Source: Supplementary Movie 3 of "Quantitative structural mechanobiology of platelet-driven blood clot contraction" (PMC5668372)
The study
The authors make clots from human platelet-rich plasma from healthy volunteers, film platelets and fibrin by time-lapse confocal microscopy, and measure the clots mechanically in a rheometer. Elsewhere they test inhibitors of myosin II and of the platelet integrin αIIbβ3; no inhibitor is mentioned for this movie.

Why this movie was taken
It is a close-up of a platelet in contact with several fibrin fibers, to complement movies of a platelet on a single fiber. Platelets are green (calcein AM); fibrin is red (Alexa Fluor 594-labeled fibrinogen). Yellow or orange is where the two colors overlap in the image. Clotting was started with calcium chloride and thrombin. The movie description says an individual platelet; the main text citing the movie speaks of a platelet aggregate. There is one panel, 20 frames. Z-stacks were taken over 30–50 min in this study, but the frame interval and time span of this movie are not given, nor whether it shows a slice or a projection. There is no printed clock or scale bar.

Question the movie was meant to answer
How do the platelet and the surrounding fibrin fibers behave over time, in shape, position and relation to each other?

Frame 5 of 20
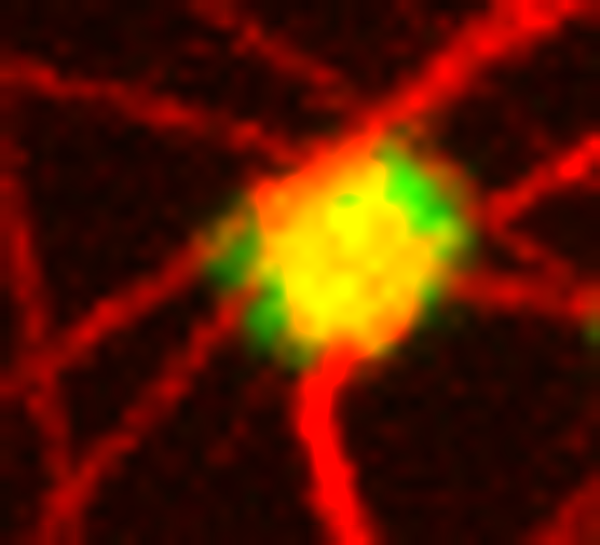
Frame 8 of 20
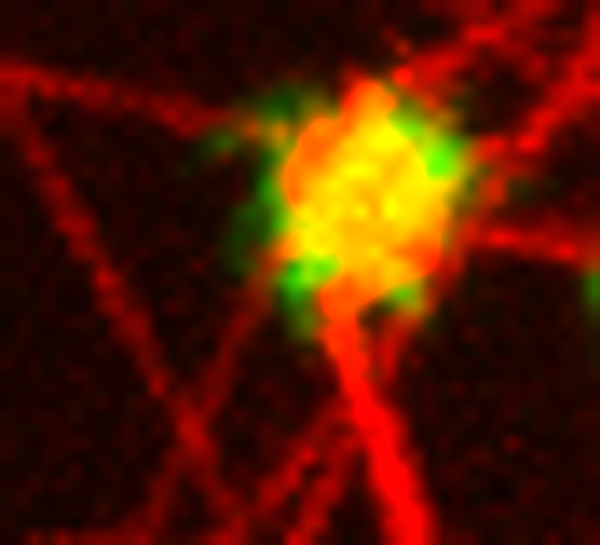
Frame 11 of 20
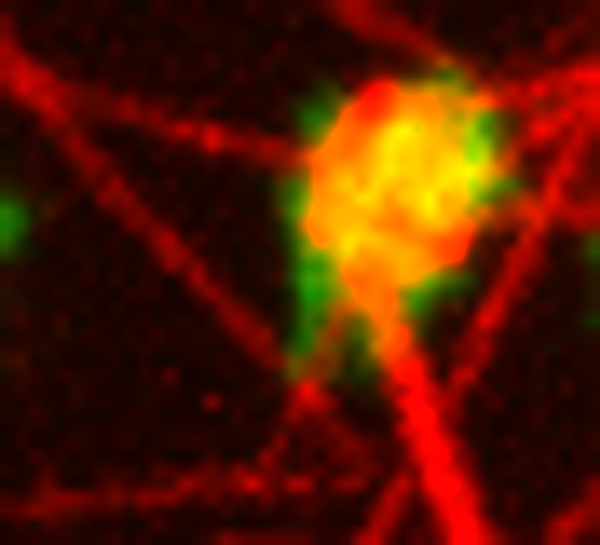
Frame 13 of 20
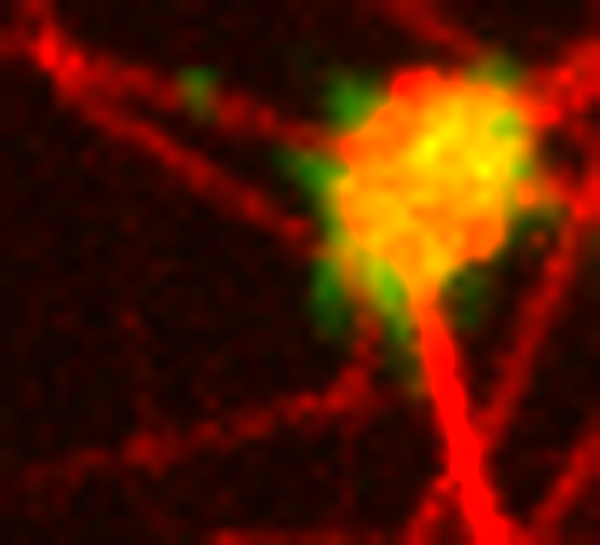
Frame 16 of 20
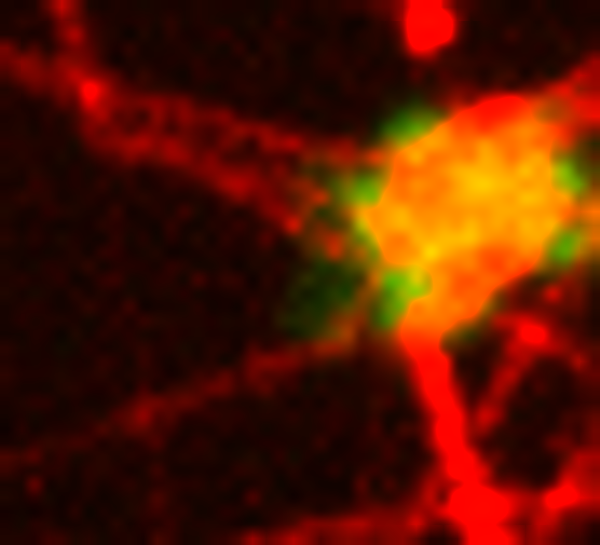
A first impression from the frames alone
Calcein process grows outward while the fiber junction moves inward, in uneven steps. Seen: a calcein-positive process lengthens from the flank in frames 9-10 and meets the junction by frame 11. The junction then comes to the flank, with the largest step in frame 13, when the fibrin triangle collapses and calcein still extends past the new contact. Simple retraction of one gripping process should shorten it as the fiber arrives. Inference: fibrin is carried inward along a standing process by actin flow or hand-over-hand regripping, possibly with a sudden slip or release. Established: activated platelets bind fibrin through integrin αIIbβ3 and pull with actomyosin.

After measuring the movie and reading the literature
Fibrin fiber drawn in beside a platelet process
In one event, a fibrin fiber swung in to the side of a clotting platelet while a thin process there stayed extended beyond it, but the fiber was already moving in before they met, and this fits the extend-and-pull behavior the authors already describe and mark with an arrow.

The mechanism is untested: there are no fiber marks, no actin label, no depth information and no inhibitor for this movie. What can be checked is geometry, in one event on one platelet unit.

A thin green process reaches out from the platelet's lower left flank as a long fibrin fiber and its junction come toward the cell. It extends clearly between frames 8 and 9 (152 to 198 px from the core center), gains about one original pixel by frame 10 (214), then slowly shortens to 207, 191, 181 and 178. The junction comes from 374 px in frame 6 to 192 in frame 12, so it was moving before the process was visible, when a short fiber already joined it to the cell. They meet at frame 11 mainly because the junction arrives. The claimed outward growth during inward motion is therefore mostly limited to frames 8-10.

The later part of the observation holds. The long fiber swings from 65° to 23°, with its largest step at frame 13. Connected green signal lies 0-12 px beyond the fiber in frames 9-12 and 70-88 px beyond it in frames 13-14, at threshold 40; other thresholds agree on the jump. So the process does stay out past the new contact, 1 of 1. The lower fiber gives no clear second case, and none of three other movies shows it.

Several facts weaken a special mechanism. The fiber crosses in one frame, so travel along the process is not resolved. Two processes flank a fiber at the contact, and identity between frames is assumed. Depth could separate process and fiber. Movie 2 shows a bead approaching before any visible process reaches it. A slip at frame 13 rests on one step, and the figure's time labels make the interval doubtful: panels matching frames 12 and 14 are labeled 59 s apart. General compaction alone is also not enough, since the upper-left node does not approach.

The source paper already reports sequential extension and retraction, hand-over-hand pulling, and filopodia that cross a gap and pull fibers transversely, citing this movie. Fig. 1e marks this process with an arrowhead. A later modeling paper says no experiment separates one filopod regripping from several taking turns; this movie does not either. I rate it as an ordinary instance of reported behavior, with one unplotted geometric detail left over.

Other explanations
(1) Fibrin carried along a standing process by actin flow or regripping, about 8%. For: green goes from 12 to 70-88 px beyond the fiber while reach falls only 191 to 178 px. Against: approach precedes contact; process identity assumed; the fiber crosses in one frame, so no gradual transport is resolved; lower fiber gives no clear second case.
(2) Different depth, so contact is only apparent, about 7% as the whole cause and possible as a contributor. For: slices 0.8 µm apart, slice or projection not stated, and a fiber that goes to the other side of a process in one frame would do so easily if at another depth. Against: the fiber ends at the flank in frames 13-14. Not tested in z.
(3) Sudden slip or release at frame 13, about 5%. For: the 62 px step is 2-4 times its neighbors, the triangle collapses, and the core (about 26 px) and lower fiber (43 px, then 41, 42) show no equal jump. Against: one event; timing insecure. By position, judged by eye, Fig. 1e panels labeled 708 and 767 s match movie frames 12 and 14, two movie steps for one 59 s label step; another pair is labeled 118 s then 117 s.
(4) General compaction as a contributor. For: the lower fiber approaches 32-43 px per frame in frames 11-16 (last step 34). Against: the upper-left node does not approach: 365, 380, 398, 389, 362, 406, 415, 415 px in frames 8-15, noisy because it lies near the image edge.

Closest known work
PMC5668372 (source, opened, passages and figures) is nearest: same process arrowed, extend-and-pull explanation; it does not measure process against fiber.
PMC10449797 (opened, passages): models a filopod detaching and re-attaching along a fiber and says no experimental evidence separates pulling by different filopodia from repeated pulling by one; this movie does not settle it.
PMC7998474 (opened, passages): repeated filopodia extension and retraction as the elementary step; modeled as springs, no single-fiber tracking in the passages read.
PMC6689027 (abstract only, not opened): pulled myosin X filopodia grow, dependent on myosin IIA; not platelets.
Meshel et al. 2005: known only as a reference in the supplement.
Left as new: only the geometric detail, 1 of 1, that the process stays 70-88 px past the fiber after contact.

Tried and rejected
Bleed-through (rejected). Duplicated frames (rejected). Whole-field phase correlation as drift: upward shifts of about 6-20 px per frame in frames 7-13, but it mixes fiber motion with drift, so core-relative distances were used. Junction tracking in frames 4-5 unreliable at the image edge. Threshold 25 in frame 10 rejected because of a passing green object. A second example at the lower fiber: tested, not clear. Matching Fig. 1e panels numerically was not possible, as figures are not in the sandbox. Movies 5-11 not opened: by description they show clusters or 3D whole-clot views.

